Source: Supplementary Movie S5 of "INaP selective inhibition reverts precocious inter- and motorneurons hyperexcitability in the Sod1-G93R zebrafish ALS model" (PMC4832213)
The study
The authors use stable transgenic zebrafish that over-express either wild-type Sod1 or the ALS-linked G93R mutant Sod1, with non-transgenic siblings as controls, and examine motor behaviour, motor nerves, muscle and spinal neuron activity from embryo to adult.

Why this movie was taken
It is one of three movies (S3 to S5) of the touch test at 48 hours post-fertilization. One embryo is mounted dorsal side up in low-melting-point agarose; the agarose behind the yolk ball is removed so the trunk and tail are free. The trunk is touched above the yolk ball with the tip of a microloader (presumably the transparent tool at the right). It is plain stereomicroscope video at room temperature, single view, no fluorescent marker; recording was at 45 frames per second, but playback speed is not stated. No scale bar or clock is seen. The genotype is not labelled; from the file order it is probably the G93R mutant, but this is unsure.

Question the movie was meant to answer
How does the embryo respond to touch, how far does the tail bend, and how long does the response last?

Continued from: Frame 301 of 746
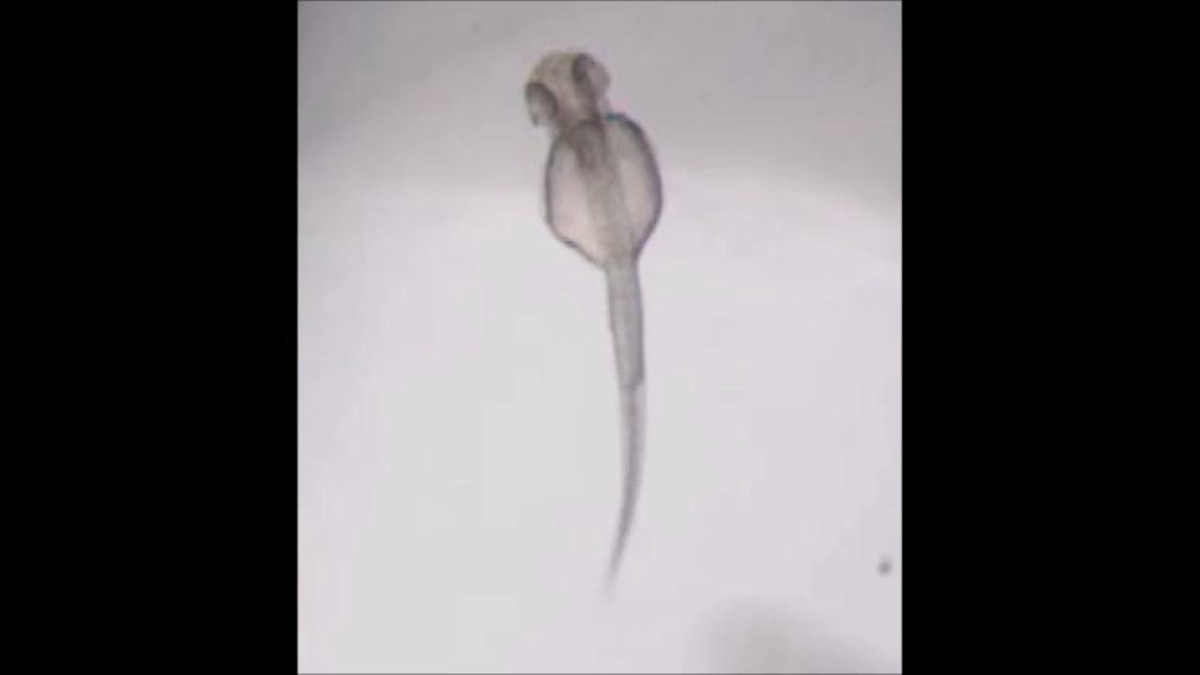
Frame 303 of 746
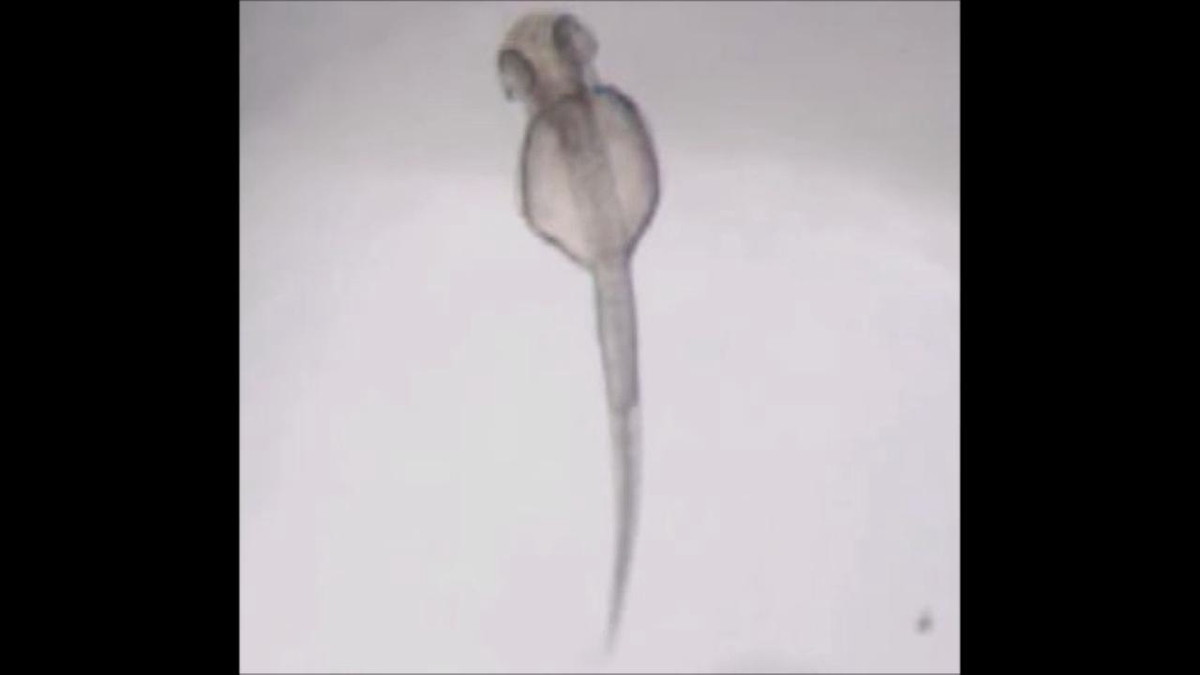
The embryo's swimming circuit looks quiet, with no new bend after the third escape. The trunk and tail keep nearly the same gentle curve as at frame 301, and sharp outlines give no sign of a fast stroke. Muscle on the two flanks is therefore probably relaxed or evenly balanced, with notochord stiffness holding the resting shape.

The embryo appears larger throughout because the view is enlarged, not because the animal or its posture changed. The matching posture and surroundings suggest that this is nearly the same moment, but an edit or change of playback speed cannot be excluded. If time is continuous, this supports the end of the third swim by about frame 301. Any later bends should be timed separately, since the frames after this point may not follow directly or at the same rate, and their angles, not their apparent sizes, should be compared with the earlier responses.

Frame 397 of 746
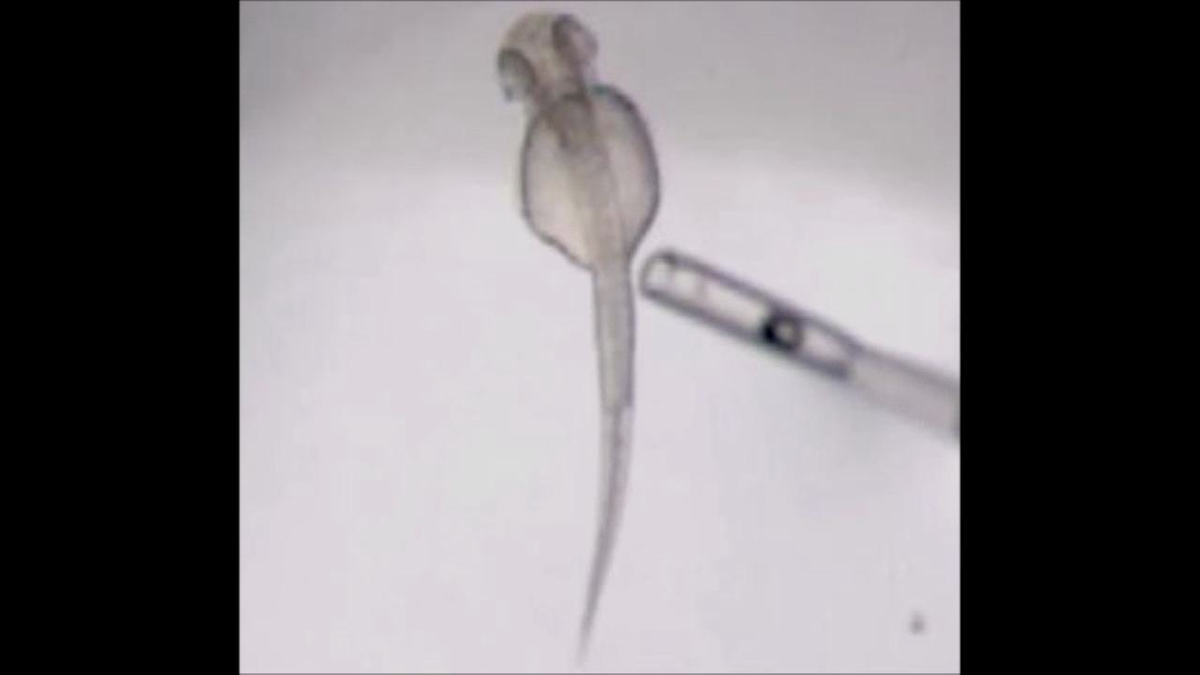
The escape circuit fires a fourth time, with large bends to both sides, and the body then returns to quiet before another touch. The tool meets the trunk base at about frame 343, moving the tail less than 3 degrees, so this response needed little displacement. At frame 345 the body is already blurred, too faint to show its first direction. At frame 347 it bends strongly away from the touched flank, past a right angle with the tip trailing outward, so muscle on the untouched side is probably contracting.

At frame 349 the trace spans both sides, and at frame 351 the tail lies across to the tool side and reaches the withdrawing tool. By frames 353 to 355 it curls into a nearly closed loop on the untouched side, then swings to the touched side at 357 to 359. Motor neurons on the two flanks are therefore probably alternating. At frame 361 only the tail still curves, and by 363 the body is sharp and nearly straight.

Fast movement lasted about 16 to 20 frames, fewer than before, but playback speed may have changed at the edit. The tail then drifts a few degrees away from the tool and holds still. Light overlap of the tool around frames 389 to 393 neither displaces the body nor evokes a bend.

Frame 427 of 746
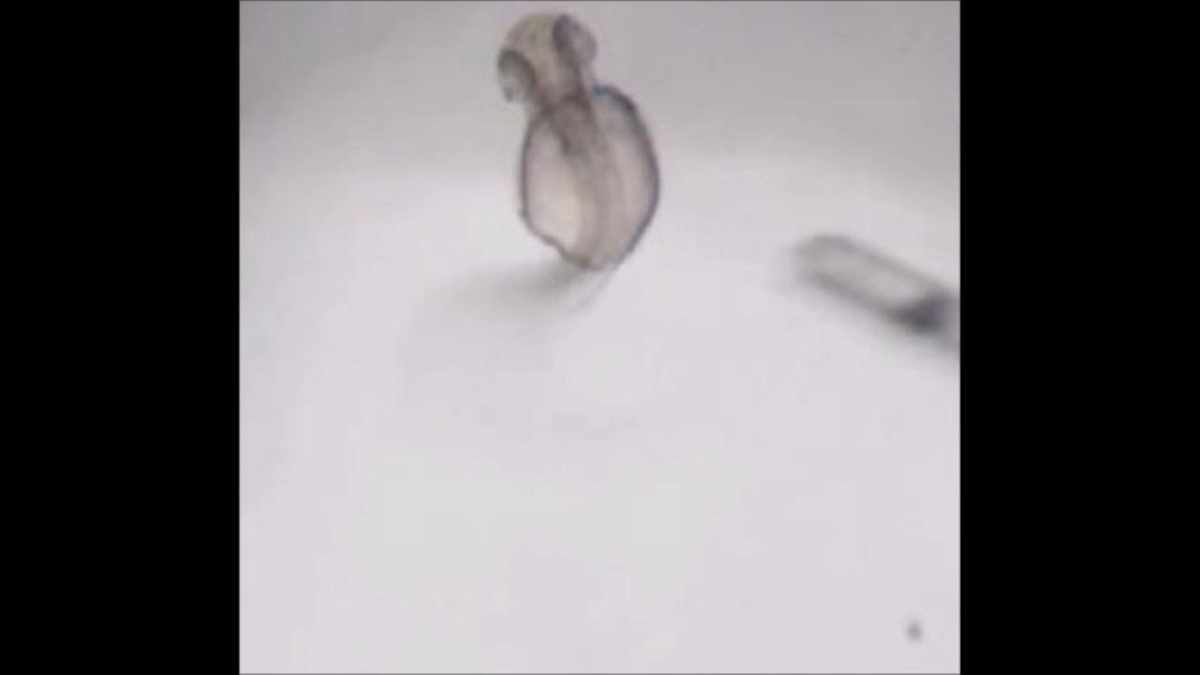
The escape circuit fires a fifth time, and the first visible strong bend points away from the touched flank. The trunk and tail rest until the tool makes contact at about frame 411. By frame 417 they have swung about 16 degrees aside as a nearly straight lever and stay there at 419, so this is probably passive leverage about the held yolk.

At frame 421 the trunk bends sharply at the yolk and the tail sweeps past a right angle on the untouched side, its tip trailing outward. Motor neurons there are therefore probably driving contraction along much of the trunk, with water drag holding back the tip. At frame 423 the body has hooked beneath the tool on the touched side, and at 425 it curls into a C on the untouched side again. The flanks are therefore alternating, probably with commissural inhibition silencing each in turn, and reversals come within two frames.

By frame 427 the tool has left, yet the trunk is still swung toward the untouched side and the tail fades into a faint loop, so fast movement continues. Such deep bends after repeated touches argue against obvious fatigue.

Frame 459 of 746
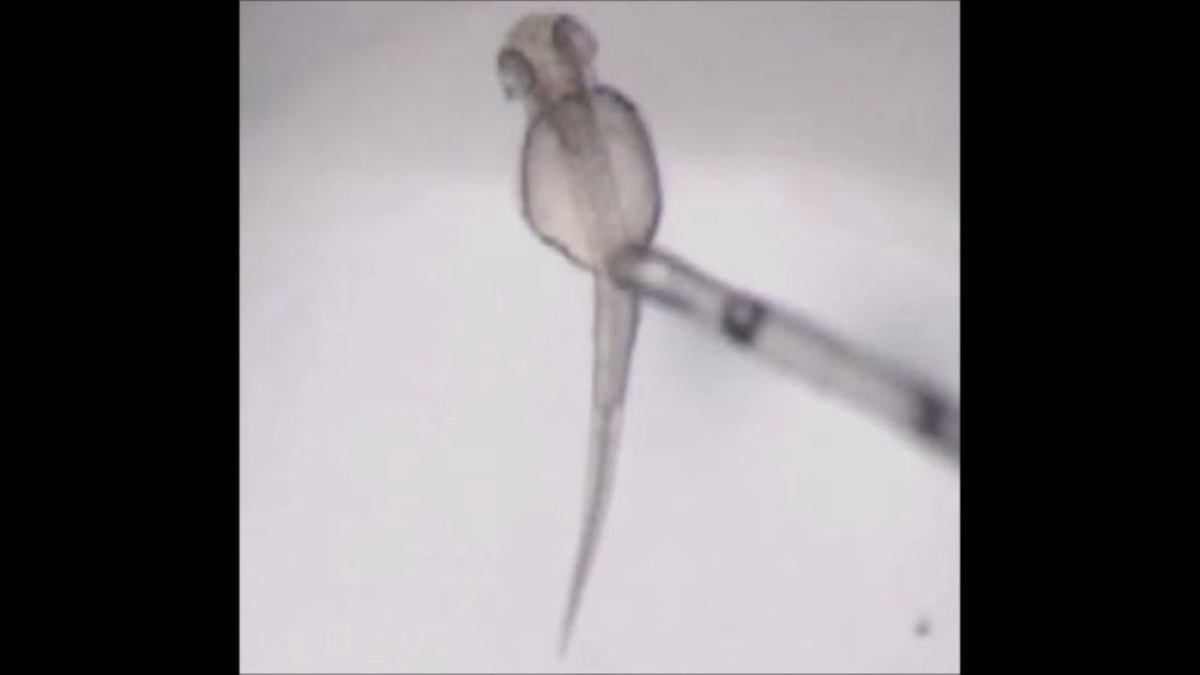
The embryo makes two more strokes, then its fifth response ends and its body relaxes. At frame 429 the trunk and tail form a deep C toward the touched side, with the tool already withdrawn, so muscle on that flank is probably contracting under spinal drive without further touch. By frame 431 the tail has swung back to the untouched side, and no later reversal is visible. Together with the earlier strokes this confirms alternating swimming.

From frame 433 the body is sharp and eases back from a shallow curve on the untouched side, the excess bend halving about every three frames, until it settles by about frames 443 to 449. Here the body leans toward the untouched side, unlike the ends of the first two swims, so the lean seems to follow the side of the last stroke rather than the side touched. Motor drive has probably faded, leaving notochord elasticity to recentre the body against water drag and any remaining muscle tension.

Fast movement lasted only about 10 to 14 frames, less than in the third response. That could reflect weaker rhythmic drive or fatigue, but also ordinary variation or altered playback after the edit.

At frame 459 the tool overlaps the trunk base without clearly displacing it, and no new bend has begun.

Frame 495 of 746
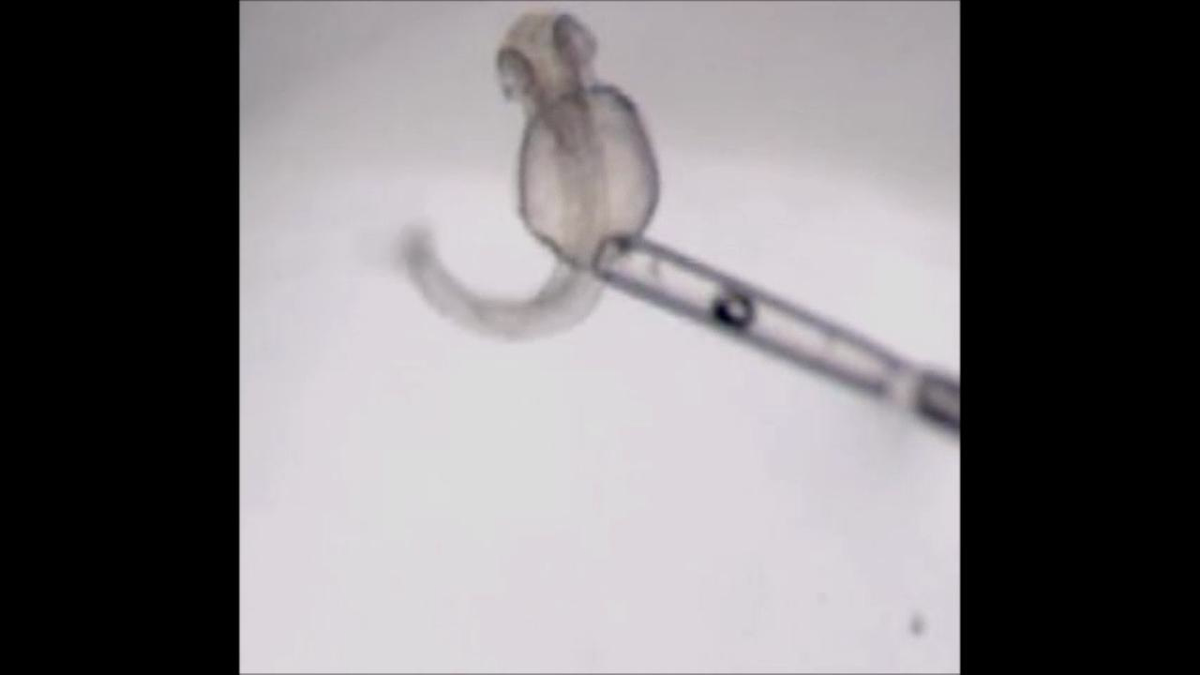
The escape circuit fires a sixth time, with the first visible bend toward the tool and the next away from it. The overlap at frame 459 brought no response through frame 477; the tool was out of focus there while the trunk was sharp, so it probably lay above the skin and excited few Rohon-Beard endings.

The tool then meets the flank at about frame 481, and by frame 489 the trunk and tail have swung about 13 degrees aside as a nearly straight lever. At frame 491 the trunk smears back toward the tool, and at 493 the body is curled beneath it, against the push, so muscle on the touched flank is probably contracting. By frame 495 the body forms a broad C on the untouched side, with the tail end turned headward beside the yolk, so the opposite flank is probably contracting along most of its length. A brief bend away just before frame 491 cannot be excluded.

The tail is still moving, so the peak angle is uncertain. Two large bends within a few frames argue against marked fatigue of the escape pathway, but say nothing yet about how long the response will last.

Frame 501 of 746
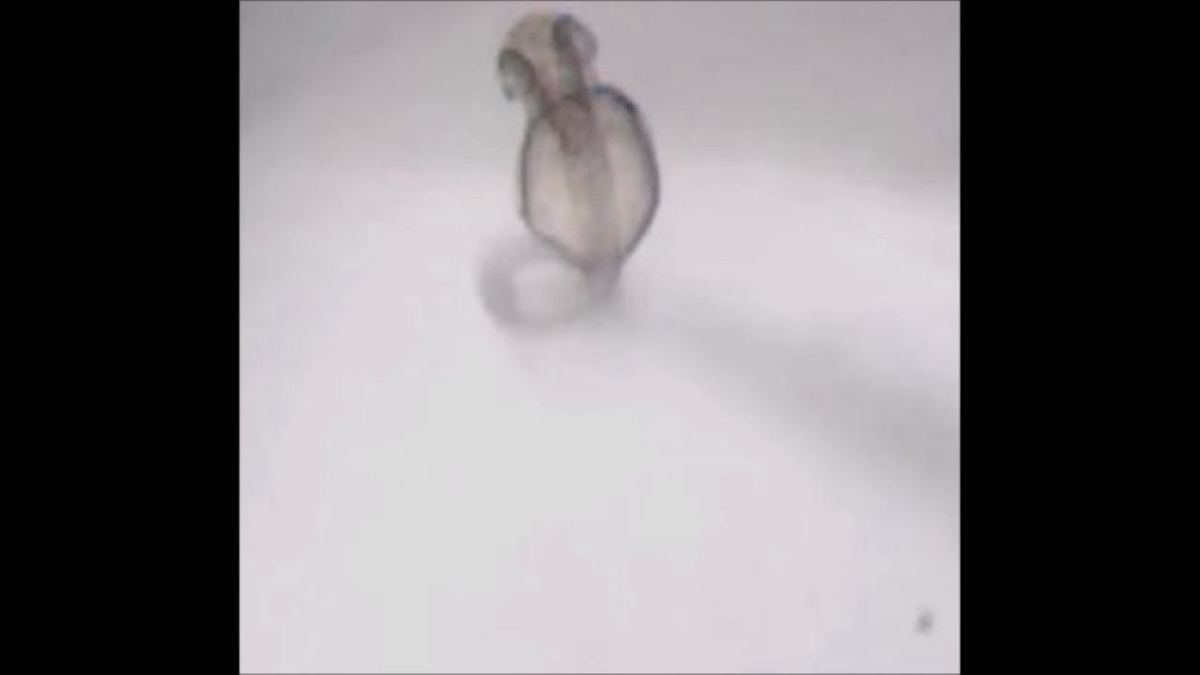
The embryo's sixth escape has become alternating swimming, with both flanks producing large bends. By frame 496 the C away from the touch has reversed: the trunk and tail curve deeply toward the tool side, so muscle on the touched flank is now probably contracting. At frame 499 the tail sweeps so fast that faint arcs appear on both sides, and by frames 500 to 501 it is curled into a nearly closed loop on the untouched side.

Elastic recoil could not carry the body so far past its resting line in each direction. Motor neurons are therefore probably firing in alternating bursts, with commissural inhibition silencing the opposite side. The tail reaches the withdrawing tool at frame 496, as in the third response, so a second touch may have strengthened the return bend.

The tool also jumps far between frames 495 and 496 with little blur, so images may be missing and stroke rate cannot be measured. The loop rivals the deepest earlier bend, giving no sign of fatigue.

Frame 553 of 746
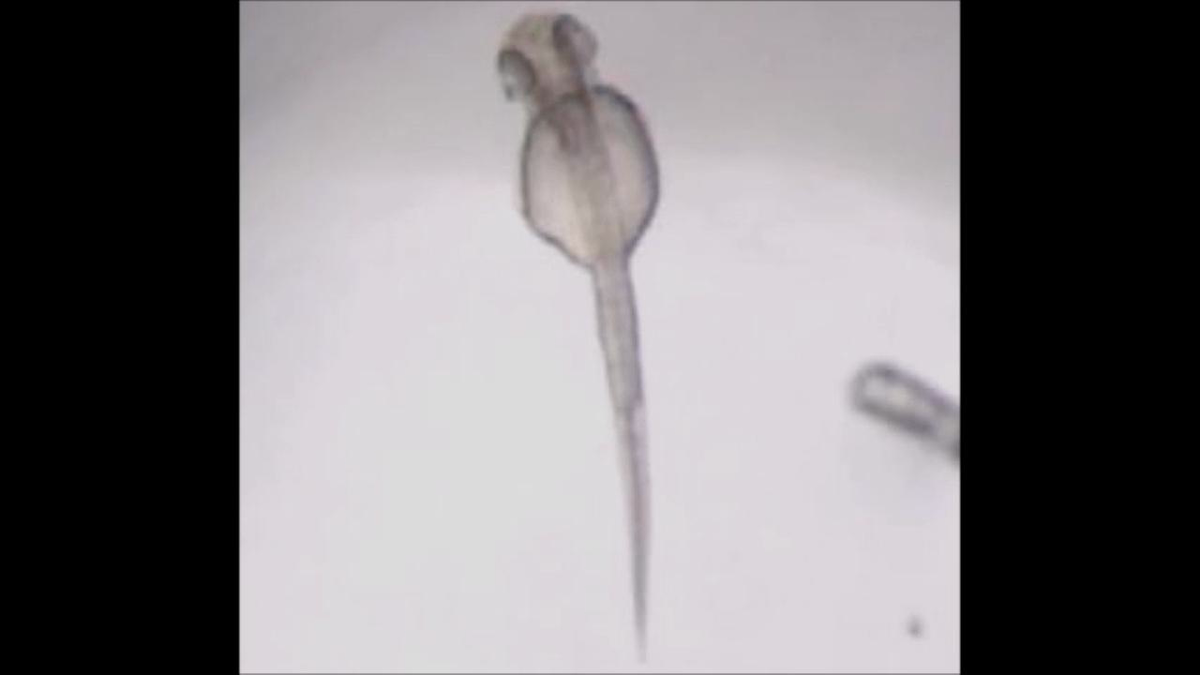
The embryo keeps swimming, then its rhythmic drive fades and the body returns to rest. Around frame 510 the trunk and tail blur into a fan spanning the midline, and by frame 518 the tail curves strongly toward the touched side. The tool is well clear by then, so spinal rhythm circuits are probably sustaining these strokes without further touch.

By frame 527 the front of the free trunk is nearly sharp while the tail still beats in a small fan. Weakening motor bursts probably no longer bend the thicker trunk but still move the thin tail, as late in the third swim.

At frame 536 the body is still, straight and leaning toward the touched side, as after the first two swims; it recentres by about frames 544 to 553. Fast movement lasted roughly 40 to 50 frames, far longer than the fifth response. That argues against progressive fatigue and favours trial-to-trial variation, although the possible missing images make durations approximate.

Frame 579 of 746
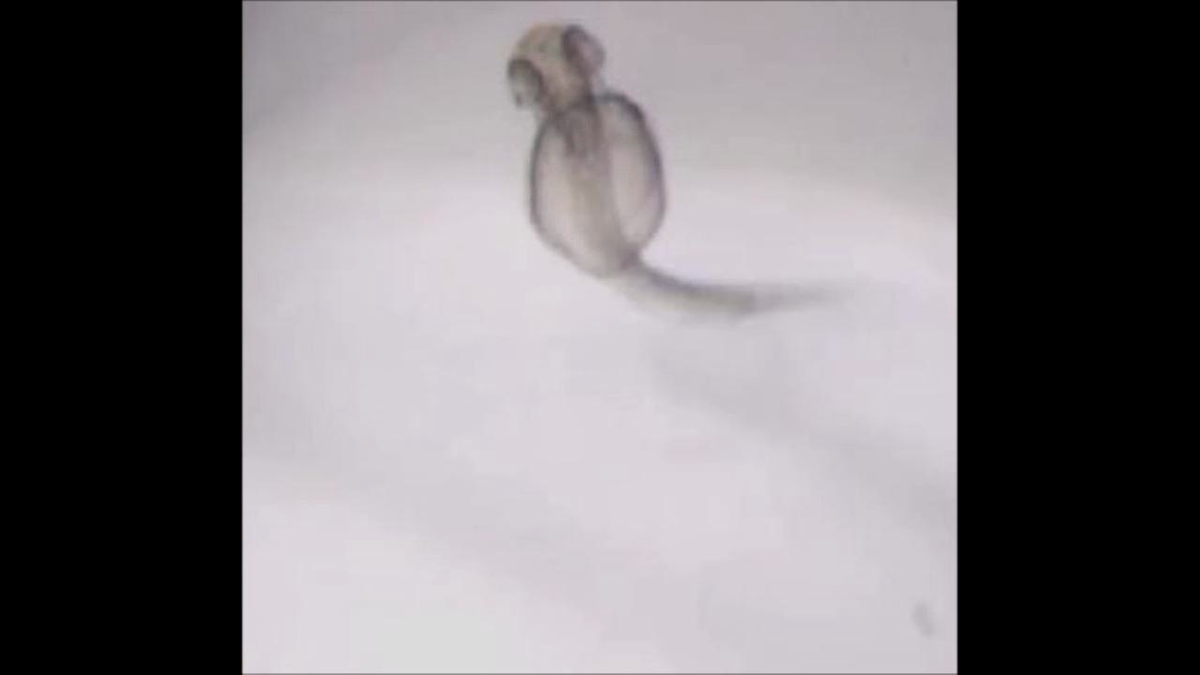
The escape circuit fires a seventh time, and the embryo throws its body from side to side while the tool still touches it. The view and tool position jump at frame 555, so this touch probably follows a second edit. The tool overlaps the trunk base from about frame 564 and moves the tail less than 3 degrees by 567, so the response again needs little displacement.

At frames 569 to 571 the body is mostly blur, with the tail tip appearing on the tool side at 571, so the first direction is unclear. At frame 573 the tail is thrown out at about a right angle on the untouched side, its tip trailing. By 575 the body hooks beneath the tool, by 577 it curls into a tight loop on the untouched side, and by 579 it lies at about a right angle on the tool side. Each bend passes well beyond the resting line, so motor neurons on the two flanks are probably firing in alternating bursts, with commissural inhibition keeping them apart.

The tool lies across the trunk until about frame 576, so repeated skin contact may be adding to this drive. By frame 579 the tool has lifted away and the swim continues. The deep bends again give no sign of fatigue.

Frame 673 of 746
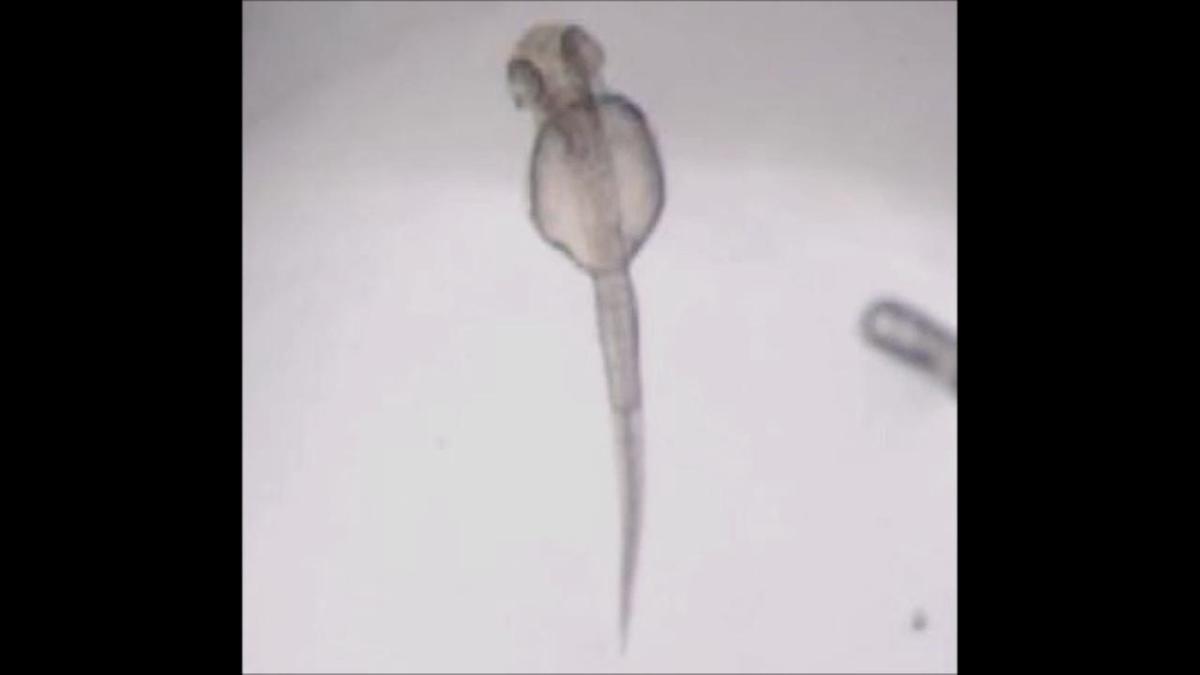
The embryo's seventh escape continues as weakening swimming, then motor drive fades and the body returns to rest. At frames 581 to 585 the tail swings from the touched side to a shallow bend on the untouched side and back, so alternation goes on after the tool has gone. From frames 587 to 595 every sampled image shows the tail curved toward the touched side, by varying amounts. This may mean strokes to the other side fell between frames, or that drive had become stronger on that flank.

At frame 597 only the tail tip is still blurred, and from frame 599 the body is sharp, nearly straight and leaning toward the touched side, again the side of the last stroke. The lean halves about every five frames and has settled by about frames 620 to 640, probably as notochord elasticity acts against fading muscle tension.

Fast movement lasted about 28 frames in all, within the earlier range, so progressive fatigue is still not evident. The tool's return by frame 673, without contact, evokes no bend.

